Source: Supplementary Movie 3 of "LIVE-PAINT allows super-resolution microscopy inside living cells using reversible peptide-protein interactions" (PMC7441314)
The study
Instead of fusing a fluorescent protein directly to the protein of interest, the authors fuse a short peptide to it. A partner that binds this peptide reversibly carries the fluorescent protein. They test this on several proteins in living budding yeast (S. cerevisiae).

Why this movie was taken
Cofilin (Cof1p), an actin-filament-binding protein, is hard to image by direct fusion. Here it carries the peptide SYNZIP18 at its C-terminus; the fluorescent partner is presumably SYNZIP17-mNeonGreen, as elsewhere in the paper. One greyscale panel shows a field of many cells by TIRF, which lights only about 200 nm above the coverslip. Imaging is diffraction-limited. Bright signal is the fluorescent label, bound or free in the cell. Red circles are overlaid by the authors, apparently marking spots picked by their tracking software (not explained in the caption). Recorded at 50 ms per frame for 100 s; clock at top left in seconds. The scale bar's length is not stated.

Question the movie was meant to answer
Where do spots of labelled cofilin appear in the cells, and what, if anything, do their positions and number do over the recording?

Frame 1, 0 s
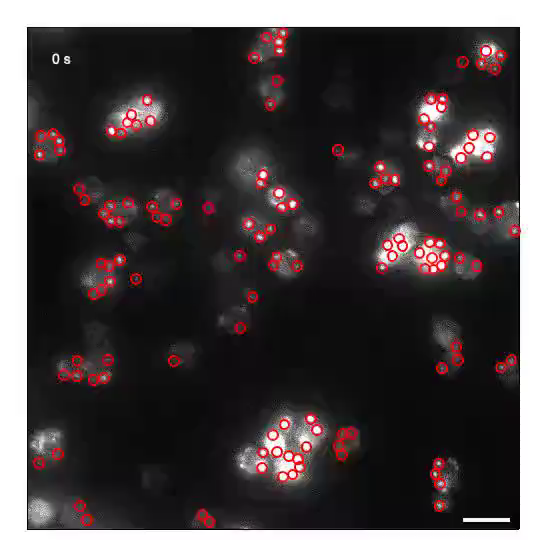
Budding yeast cells are being watched at the cortex facing the coverslip, where actin patches assemble during endocytosis. In other work, Arp2/3 builds a branched actin network that helps bend the membrane inward; cofilin binds the ageing, ADP-rich filaments and severs them, so the patch comes apart and its actin is recycled. The actin phase of a yeast patch lasts roughly 15 to 25 s; labelled cofilin arrives shortly after the first actin and stays about 21 s on average, with wide spread, while the vesicle is internalized (PMC5014199). A recording of 100 s therefore leaves time for several rounds. Here cofilin carries only a short peptide, and the fluorescent partner binds and leaves it, so a spot should mark a local concentration of cofilin, while haze combines free label with diffuse cofilin.

At the start, many cells already hold several discrete spots, often along the edge of the cell's visible footprint, as expected if patches at different stages coexist. Without an actin marker, calling them patches is an inference. Cells differ greatly in brightness: a few are filled with intense signal and many are faint, probably through differences in label level or in contact with the coverslip. In the brightest cells, marked spots barely stand out from the haze, so the dimmer cells are the safer guide. Whether spots turn over or move cannot be judged yet.

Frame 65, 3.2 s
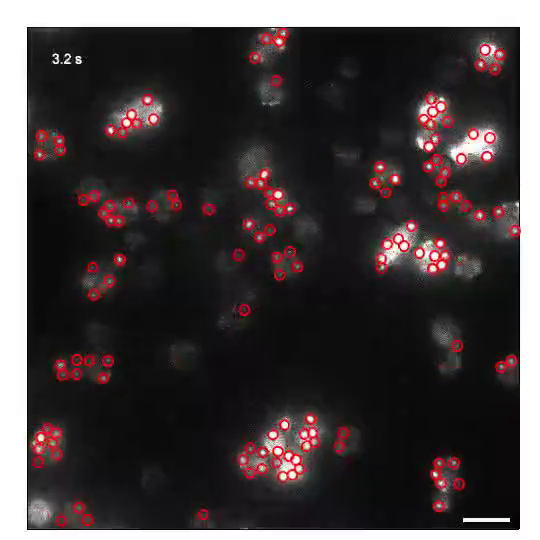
Most of the brighter cofilin concentrations hold their place over these 3 s, so cofilin seems to be retained at fixed cortical sites rather than drifting freely. In the central cells and the dim cells to their left, the strongest spots stay within about a spot's width of where they began. That fits actin patches, which in other work last longer than this interval, but other stable cofilin assemblies would look the same. If label molecules are exchanging on these sites, binding and release must roughly balance, since the spots persist.

The fainter marks come and go within about a second, too fast for a whole patch cycle and more likely weak signal crossing the detection threshold. The cell near the lower left gains several marks, but it already had bright structure there, so this need not be new assembly. Haze falls in some bright cells, probably through bleaching, leaving their spots clearer. No convincing patch birth, loss or directed movement is visible yet.

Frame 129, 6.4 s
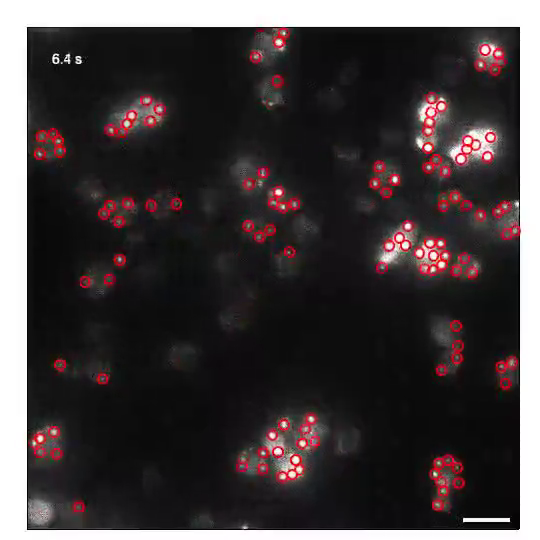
Cofilin sites stay put over these 3 s while the label at them changes unevenly. In the central group of cells, one strong spot dims to a faint remnant within about 2 s without shifting sideways, while the brightest spot in the cell just below stays intense. Uniform bleaching would not easily separate two such close neighbours, so this is the best candidate so far for local loss: perhaps a patch being severed and dispersed, or moving inward out of the thin lit layer. Partner molecules leaving or bleaching at that one site remain possible.

Several dim cells, including the one below this group and one near the left edge, lose most of their marks in steps as their signal sinks toward background, which bleaching could explain. Two dim cells on the right gain marks that mostly persist, and the brightest cell gains several in its interior. As its haze thins, these are probably existing concentrations becoming detectable; new cofilin recruitment is not shown.

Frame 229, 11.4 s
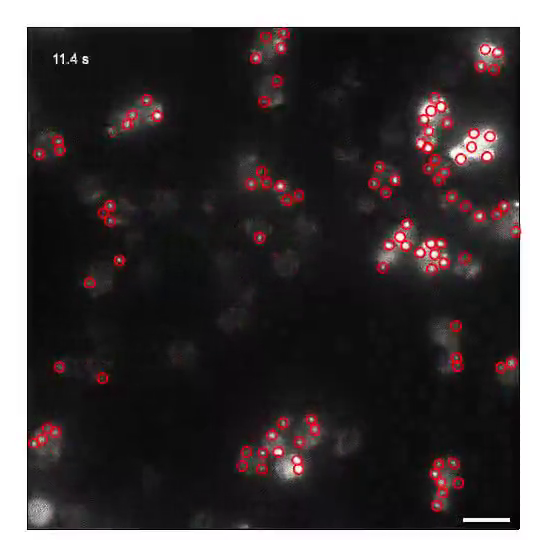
Cofilin label now builds up locally, the first good candidate for recruitment. At the right-hand end of the elongated cell at upper left, a site between two existing spots becomes distinct by about 8 s, strengthens over the next second or so and is the cell's brightest at 11.4 s. It rises while the cell's haze and its other strong spots fade, so thinning background alone would not explain it. Cofilin is probably loading onto an ageing actin patch, although a patch drifting into the lit layer, sites merging, or fresh partner binding could look similar.

In the central group, the persistent bright spot shifts slightly early on together with its neighbours, so the cell itself moved, not cofilin along the cortex. That spot then holds position and weakens toward the end, perhaps through patch disassembly or bleaching. Several dim cells keep losing detectable sites, one of them all its marks, as expected from bleaching. Elsewhere most sites stay fixed.

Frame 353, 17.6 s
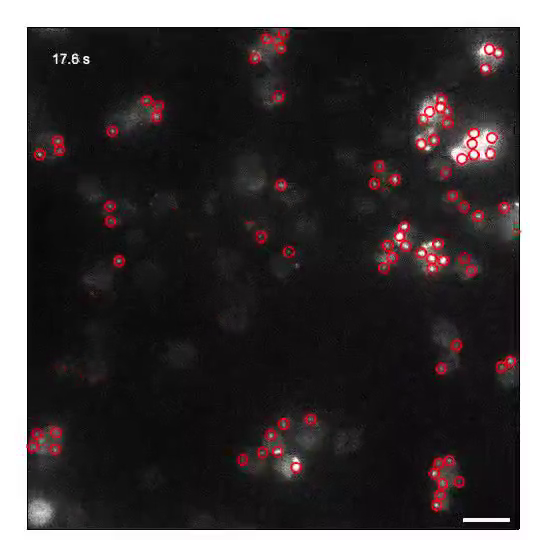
Cofilin label at the recruitment candidate in the elongated cell at upper left is now declining: the site that peaked near 11.4 s stays in place but is much weaker by 17.6 s. A rise and fall within about 10 s suits cofilin joining and then leaving a disassembling actin patch, though bleaching probably contributes because neighbouring interior sites also fade. In the central group, the long-lived bright spot weakens gradually over the last few seconds, without moving along the cortex.

A dim cell below that group, unmarked at 11.4 s, develops faint edge spots from about 14.4 s. Cofilin may be loading there, since bleaching alone would not create spots, but they are weak enough for partner rebinding or small focal changes to explain them.

Other dim cells mostly lose sites. In the brighter two-lobed cell, clear spots briefly lack marks at 14.4 s, so falling mark counts overstate cofilin loss.

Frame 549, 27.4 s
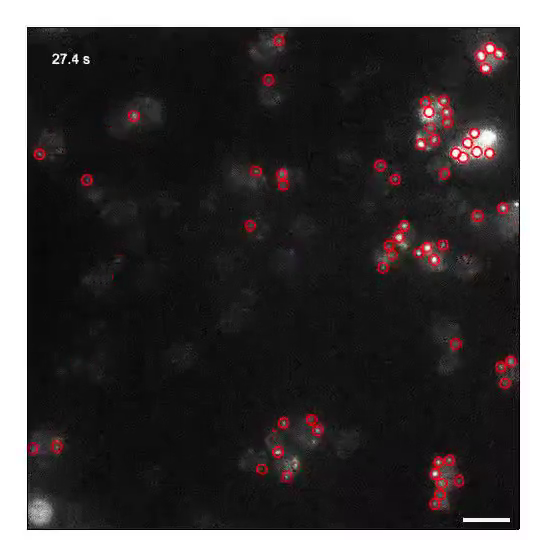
Cofilin now moves within a cell, the first clear case. In the elongated cell at upper left, the upper rim site holds still until about 20 s, then slides inward by about the width of one mark in 4 s and is undetected by 24.8 s, beside an interior site. That interior site and one at the left end stay put, so the cell itself did not move. In other work, cofilin stays on patches while vesicles are internalized (PMC5014199), and vesicles then travel away along actin cables (PMC4775215). An internalized patch still carrying cofilin is therefore a likely reading. The cell's right-end sites are lost without such movement, while the interior one has been present since about 18 s, possibly new recruitment.

Most sites do stay fixed. In the cell at lower right, seven sites keep almost the same positions for the whole 10 s, which fits either actin patches or more stable cofilin assemblies.

Other sites lose label locally. In the bright two-lobed cell, one of two strong neighbouring sites largely disappears between 24.2 and 25.8 s while the other stays intense, which bleaching alone would not readily produce. Disassembly or inward movement is likelier. The faint edge site noted in the dim central cell holds its place until 25.8 s and is undetected at 27.4 s, though its signal is near threshold. Fading haze elsewhere suggests continued bleaching.

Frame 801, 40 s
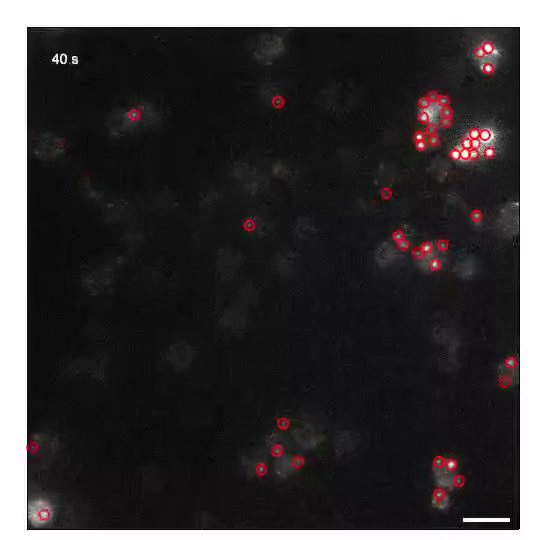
Cofilin sites now travel in two cells whose other sites stay put. In the lower-right cell, the upper-right rim site brightens to nearly twice its signal from about 33 s and, from 35 s, begins to slide along the cell's edge, by about half a mark's width at 40 s. Cofilin seems to be loading onto a structure as that structure moves. In the lower central cluster, a site in the upper-right cell slides by about a mark's width, mostly between 29 and 31 s, while the site beside it does not follow. Patches or vesicles carried with moving actin could do this; the movie does not show what pulls them. In the right-hand cell of the central pair, one site also creeps outward by about half a mark's width.

Elsewhere label leaves locally. In the upper lobe of the bright two-lobed cell, the large interior site that outlasted its neighbour spreads from about 35 s and drops to diffuse haze by 38 s, while sites on that lobe's right edge persist. Bleaching alone is an unlikely cause; a cofilin-rich structure may have come apart or moved out of the lit layer. A smaller site appears at the haze's left margin from about 37 s.

The lower-right cell also loses its strongest left-hand site at about 32 s. Many dim cells fall below detection, and the brightest cell's sites separate as its haze thins, both consistent with bleaching. The elongated cell's interior mark vanishes and returns in place, probably threshold flicker.

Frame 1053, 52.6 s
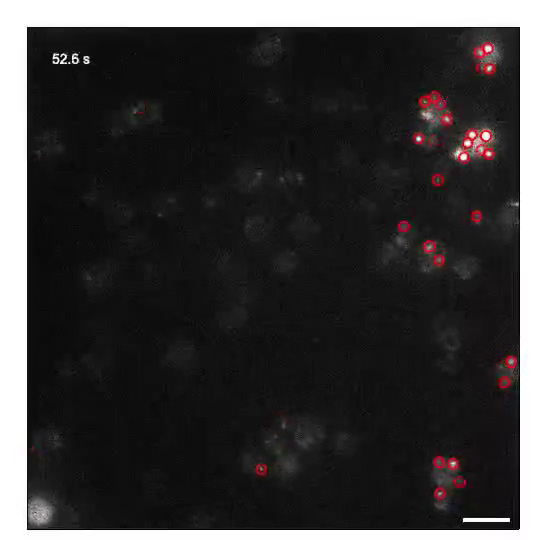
Cofilin builds up and leaves at one site within about 10 s, the clearest such cycle so far. In the bright two-lobed cell, the small site at the upper lobe's left margin brightens several-fold between 40 and 43 s, stays strong to about 48 s and loses most of its signal by 52 s. It shifts by half a mark's width as it brightens, then holds still. Bleaching cannot explain the rise, so cofilin probably loaded onto an actin patch that then came apart, although a structure entering and leaving the lit layer could look similar.

In the right-hand cell of the central pair, the upper site keeps a fluctuating but strong signal until 48 s, then drops steeply by about 50 s without moving: local loss. The site below it is briefly unmarked from 45.4 s, reappears by 47 s almost where it was, then creeps outward by about half a mark's width up to 52.6 s. One slowly moving site explains this better than a new assembly.

The lower-right cell's upper-right rim site completes its slide by about 44 s and then drifts little. Three other sites there persist through nearly all of this interval and have been in place for over 40 s, about twice the average cofilin visit, which favours stable assemblies or repeated patch formation at the same places.

In the brightest cell, the lower row of sites thins out while the strongest upper site stays intense, again pointing to local loss. Most dim cells drop below detection, probably through bleaching.

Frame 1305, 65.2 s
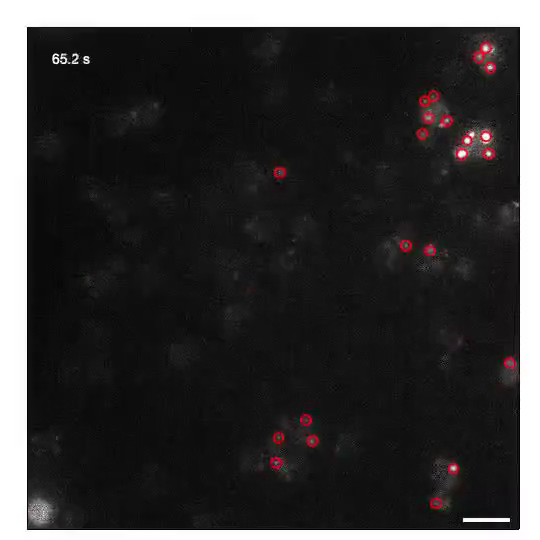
Cofilin sites at lower right favour repeated local assembly over stable structures. Of the four sites there at 52.6 s, the right-hand one is undetected from 58.8 s and the upper-left one, intermittent throughout, is gone at 65.2 s. At the bottom, a second site appears beside the existing one by about 60 s, and only the new one is marked at 65.2 s. Because both coexist, replacement is likelier than sliding. Only the bright upper-right site lasts, and it creeps slowly along the cell's edge, by about half a mark's width over the interval, so it is not a fixed structure either.

In the central pair, the right-hand cell's lower site keeps creeping outward until about 57 s and is then lost. In the two-lobed cell, the strong lower-left site dims and shifts about half a mark's width inward while other sites hold still. That could be a patch leaving the cortex, or a neighbour outlasting it. A weaker interior site is marked intermittently near the one that faded.

In the left cell of the central pair, a site is marked again from about 54 s through 65.2 s where one was already marked until 47 s. Its weak signal barely changes as the mark returns, so this is probably threshold flicker, not new recruitment. Marks in the faintest cells mostly flicker too.

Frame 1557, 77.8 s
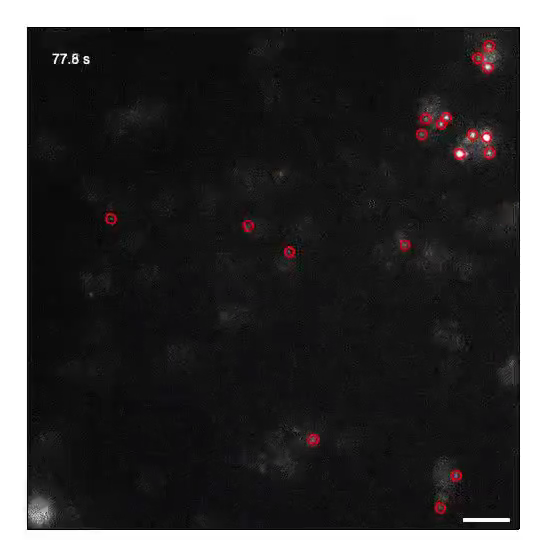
A long-lived cofilin site now slides along its cell. At lower right, the upper-right rim site stays put until about 69.4 s, then moves along the cell's edge by about two thirds of a mark's width in 3 s and stops. It stays visible as a single spot throughout, so it moved; it was not replaced. The cell's haze does not shift, and a site at its upper left is briefly marked again at its old place, so the whole cell did not move, although the bottom site shifts slightly the same way at about 68 to 71 s. A patch or vesicle carried by moving actin would fit, but neither actin nor membrane is labelled here.

Elsewhere cofilin continues to leave individual sites while close neighbours keep theirs. In the brightest spotted cell, near the right edge, the weaker member of a tight upper pair fades over about 10 s. Its partner persists, so the shifted mark reflects local loss, not movement. In the topmost cell, the upper site loses much of its signal between about 71 and 75 s while the lower stays bright. Disassembly or inward movement out of the lit layer fits both better than uniform bleaching.

In the left cell of the central pair, the faint site is last marked at 69.4 s and again in place from about 76 s. Its signal stays near threshold, so this says little about turnover.

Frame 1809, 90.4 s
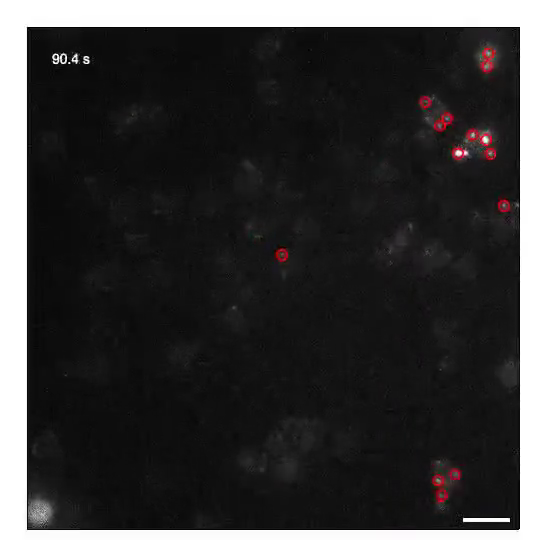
Cofilin sites keep forming in a few cells late in the recording, so turnover has not simply run down with bleaching. In the lower-right cell, the bottom site is lost by about 80 s, and a new site on the left appears from about 82.6 s, roughly doubles its signal by 88 s and holds through 90.4 s. That rise suggests cofilin loading, since bleaching would only dim it. Another site is marked briefly at the bottom, more than a mark's width from the lost one. The right-hand site, which slid earlier, now stays in place while its mark flickers. This strengthens the case for repeated patch assembly.

In a dim cell at the right edge, a site that was first marked just before this interval is marked almost continuously to 90.4 s without moving, probably another recruitment.

Loss and movement remain local too. In the topmost cell, the lower site dims sharply between 84 and 86 s, while the upper one creeps toward it by about two thirds of a mark's width. The two-lobed cell's left interior site is undetected from 86.2 s, while its right-edge pair persists. The four sites in the brightest spotted cell barely move, and beside the lower-left one a smaller, unmarked concentration has become distinct, perhaps new cofilin loading. Marks in the faintest cells are mostly fleeting and unsafe to count.

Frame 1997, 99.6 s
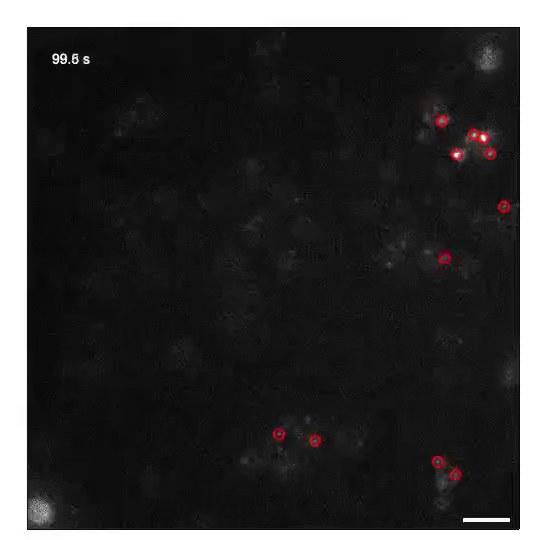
Cofilin sites keep turning over to the end, mostly in place. In the brightest spotted cell, the small concentration beside the lower-left site is marked at 92 and 93.6 s but not from 95.2 s, while the four main sites change place little: probably brief cofilin loading, though threshold flicker is possible. The topmost cell loses its last marked site by 96.6 s but keeps its haze, so label remains without a distinct concentration. The two-lobed cell's right-edge pair becomes a single site by 95.2 s.

At lower right, the left site slides along the cell by about half a mark's width from 90.4 s and is last marked at 96 s, some 13 s after it appeared, a patch-like history. One is marked at the upper left from about 97 s, where a site has come and gone several times, which suits repeated patch assembly or detection near threshold. In the dim cell at the right edge, the site has now lasted over 20 s, within the usual range for cofilin on one yeast patch (21.5 ± 8.9 s, PMC5014199), so a single recruitment still fits.

Overall, cofilin concentrates at sites that mostly hold position and appear and disappear locally, while a few slide by up to about a mark's width within seconds. Falling numbers probably mix bleaching with turnover.

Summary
In budding yeast, cofilin binds ageing actin filaments and severs them, helping endocytic actin patches come apart. Here the label shows cofilin concentrating at discrete sites near the coverslip, often at the rim of the cell footprint. Without an actin marker, calling these sites patches is an inference.

Sites were numerous at 0 s and mostly held position. Turnover was local. In the elongated upper-left cell, a site strengthened until about 12 s and had weakened in place by 17.6 s. In the bright two-lobed cell, one strong site vanished near 25 s and another by 38 s while neighbours persisted; a third brightened at 40 to 43 s and had largely gone by 52 s. A minority of sites moved, most clearly one at lower right, which slid along the cell's edge at 35 to 44 s and again at 69 to 72 s.

Marked sites fell from 140 at 0 s to about 46 at 40 s, 22 at 65.2 s and 11 at 99.6 s. Haze thinned in most cells, so bleaching probably explains much of this decline.

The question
The movie answers most of this. Labelled cofilin sits in small spots at or near the cortex, commonly at footprint edges and sometimes inside. Most spots stay put: of those followed for over 8 s, half end within about a sixth of a mark's diameter of where they began, and only about one in ten shift by half a diameter or more.

Some do travel. Clear cases are the upper rim site of the elongated cell (20 to 24 s), a site in the lower central cluster (29 to 31 s), the lower site in the right-hand cell of the central pair (47 to 57 s) and two sites at lower right (35 to 72 s and 90 to 96 s). Neighbouring sites did not all follow, so these are not simply cell movements. The authors' companion tracking movie follows the first lower-right site as one moving cluster.

Spots also appear and disappear locally (8 to 17.6 s, 40 to 52 s, 82 to 96 s). Their number falls steeply, but bleaching, threshold flicker and missed marks prevent reading this as loss of cofilin. TIRF cannot separate movement out of the lit layer from disassembly.

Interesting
The lower-right mover nearly doubled in brightness as it began to slide, and stayed visible for over a minute, well beyond the roughly 21 s average for cofilin on one patch (PMC5014199). If the scale bar is 5 µm, which fits yeast cell size, its fast step ran at about 0.25 µm/s, the order reported for yeast endosomes, whose movement depends on actin (PMC4775215). It could be a persistent actin structure or a vesicle carrying cofilin. I am sure of the movement, not its cause. Imaging Abp1 and an actin-cable marker alongside, and adding latrunculin, would separate these.

The brightest spotted cell kept its main sites nearly fixed late in the movie, also beyond a typical visit. They could be stalled patches, label aggregates or sites of repeated assembly. I am fairly sure of the persistence.

Label loss was uneven. The initially bright lower central cluster was faint by 40 s, while right-hand cells kept strong spots and the bottom-left cell stayed hazy with almost no marked sites. Label reserves, illumination or, in the hazy cell, autofluorescence or death could explain this. Confidence in the difference is high. Flat-field calibration, unlabelled controls and a viability dye would help.

